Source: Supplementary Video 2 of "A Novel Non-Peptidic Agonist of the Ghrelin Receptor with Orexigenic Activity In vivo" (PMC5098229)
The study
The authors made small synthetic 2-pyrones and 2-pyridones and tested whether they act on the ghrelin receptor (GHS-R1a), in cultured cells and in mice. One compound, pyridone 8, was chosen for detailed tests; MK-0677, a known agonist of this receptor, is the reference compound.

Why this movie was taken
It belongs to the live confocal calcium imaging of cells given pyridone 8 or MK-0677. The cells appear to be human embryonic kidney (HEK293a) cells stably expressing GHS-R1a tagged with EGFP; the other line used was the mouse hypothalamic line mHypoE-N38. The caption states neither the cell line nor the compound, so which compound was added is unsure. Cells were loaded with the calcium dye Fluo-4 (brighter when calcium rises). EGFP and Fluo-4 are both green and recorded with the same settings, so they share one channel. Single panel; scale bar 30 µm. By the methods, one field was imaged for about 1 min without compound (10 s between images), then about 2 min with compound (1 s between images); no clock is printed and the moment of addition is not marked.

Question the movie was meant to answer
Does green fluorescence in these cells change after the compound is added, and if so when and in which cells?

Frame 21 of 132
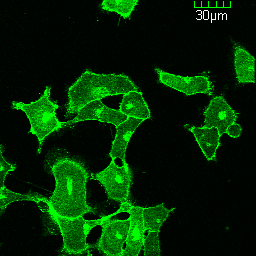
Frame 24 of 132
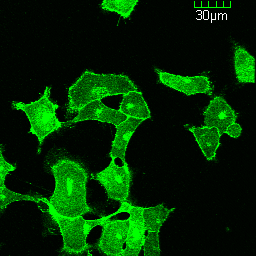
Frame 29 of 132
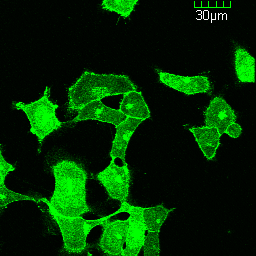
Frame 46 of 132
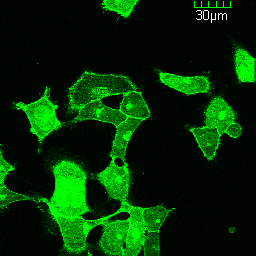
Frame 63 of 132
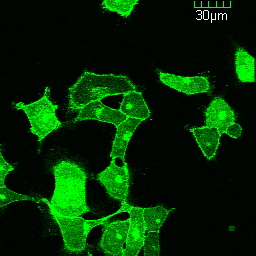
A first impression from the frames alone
Receptor-bearing cells that barely respond while touching neighbours respond strongly. Frames: both cells keep sharp receptor-EGFP outlines and a perinuclear body, yet their interiors hardly change through frames 20 to 46. The chain cell just above the small gap and the large top cell clearly fill. Known: Gq responses vary between cells with coupling, store content and dye loading, and gap junctions can pass calcium or IP3 between neighbours. Inference: visible surface receptor does not by itself set sensitivity here, and these contacts do not pass enough signal to recruit the silent cells. Poor dye loading is the simplest alternative, because EGFP shares the channel and could make a dye-poor cell look loaded.

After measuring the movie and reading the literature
Two receptor-bearing cells respond weakly beside strong responders
In the main rise, two touching kidney-line cells with clear ghrelin-receptor outlines brightened by only about 15% while two cells they touch brightened by 70-95%, which fits ordinary cell-to-cell spread in calcium responses, although poor dye loading was never tested.

Nothing in this movie tests whether the two weak cells hold working dye, so what follows is about fluorescence, and calcium is inferred.

Two touching cells carry the ghrelin receptor at their edges, yet their interiors barely brighten when most of the field does. That part of the first reading is correct. Measured away from rim and perinuclear body, the cells beside the larger gap reach 1.17 and 1.13 times their level just before the rise; the chain cell they touch reaches 1.95 and the large top cell 1.70. Moving the boxes or the baseline keeps both below those neighbours. Of 19 cells sampled, 4 stay at or below 1.21, these two among them, and 15 reach 1.36-2.22; the other two weak cells are cut by the frame edge. Both nuclei gain about 9 grey levels on time, but the second cell's lower cytosol gains nothing, so its response is near the detection limit. Saturation is not the reason.

Visible receptor did not predict the response: no correlation was detected over 11 cells. One optical section through near-saturated EGFP is a poor measure of receptor, so this only supports the first reader's caution. In the other receptor-EGFP movie, 2 of 6 cells rise 1.10-1.12 and 2 of 6 double.

Poor dye loading remains the main rival. Against it, both nuclei match the responding chain cell's nucleus at frames 1-6, where a membrane receptor should add little. Out-of-focus membrane or free EGFP could explain that light. A focus jump at addition lifts both nuclei at frame 8 and could hide an early response.

The claim about contacts is not supported either way. HEK293 pairs are ordinarily coupled (PMC11346430), but coupling need not equalise calcium. Neighbours are no more alike than shuffled cells over 12 contacts, and no consistent gradient leads away from the contacts. Two cells cannot show that signals fail to pass.

The paper plots only averages of this experiment (Fig 5A) and the text read mentions no weak responders; its supplementary PDF was unavailable. The general point is known: ATP-evoked calcium depends on pre-existing cell state, and the low-response cluster had the highest inferred receptor activity (PMC5199124). What is new is only this instance. An end-of-run ionomycin step with a red calcium dye would settle the dye question.

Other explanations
Poor working Fluo-4, brightness mostly EGFP (about 30%). For: shared channel; small absolute rise; B's lower cytosol does not rise; no ionomycin step. Against: C-like nuclear brightness at frames 1-6 and a small, timely nuclear rise. T, with a much dimmer interior, still gains +40, which shows only that T has dye. Not excluded.
Earlier response during the frame-8 addition/focus jump (about 8%). For: both nuclei step up at frame 8 and stay up, and end below frames 1-6. Against: the whole image changes plane at those frames and rims brighten too.
High receptor level blunts the response, through constitutive activity or store depletion (about 5%). For: in Video 3 the dim-rimmed cells (168, 171) rise 2.17 and two bright-rimmed cells (245, 255) rise 1.10-1.12. Against: the spindle cell, rim 247, rises 1.45; rims saturate and planes differ; no correlation detected in the main movie.
Saturation, scatter or duplicate frames (about 2%). Against: 0-2% saturated pixels, flat ROIs outside C and B, no duplicates.
Contacts: that A and B stay low does not show absent coupling. Wild-type HEK293 pairs are coupled in a median 100% of tests (PMC11346430); coupling need not equalise calcium and this clone was not tested. A's rise is larger at the C end (+12.6) than far from it (+6.2) but not steadily, and B shows no consistent gradient. Passage of signal is neither shown nor excluded.

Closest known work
Nearest: PMC5199124 (opened, passages): single-cell ATP-evoked calcium depends on pre-existing cell state; its low-response 'negative feedback' cluster has the highest inferred receptor activity and is insensitive to receptor level. Same: receptor level need not set amplitude. Differs: ATP receptors, receptor inferred rather than imaged, other cells, no contact analysis.
PMC11346430 (opened): wild-type HEK293 pairs coupled through Cx43/Cx45. Differs: electrical coupling, no agonist calcium.
PMC5855233 (opened): HEK293 with NK1 receptor; large expression variation, and a 50-fold DNA range changes the calcium signal only four-fold. Differs: transient transfection, spot averages.
PMC4113378 (opened): same group's GHS-R1a line, plate-reader calcium; no single-cell calcium in passages read.
PMC5276804 (opened): Fluo-4 in single HEK cells; no receptor-EGFP comparison in passages read.
Left as new: only the instance, two weak ghrelin-receptor-EGFP cells touching strong responders.

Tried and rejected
Rejected as the cause: saturation, repeated frames, ROI placement, choice of baseline. Scatter outside C and B is flat, but the hole beside A and B gains +2.6. Rim brightness as predictor: no correlation detected in 11 cells. Neighbour similarity: none detected over 12 contacts. Gradient from the A/C and B/C contacts: not consistent. Late bright step in the N38 Videos 1 and 4: 20 of 21 and 10 of 10 segmented cells gain at least 1.2-fold, including Video 1 cells that had barely responded; weak responders can carry working dye there, but that line has no EGFP and the step's cause is not stated, so this does not test A and B. Searches for tagged receptor level against calcium response in single HEK cells gave no direct match.

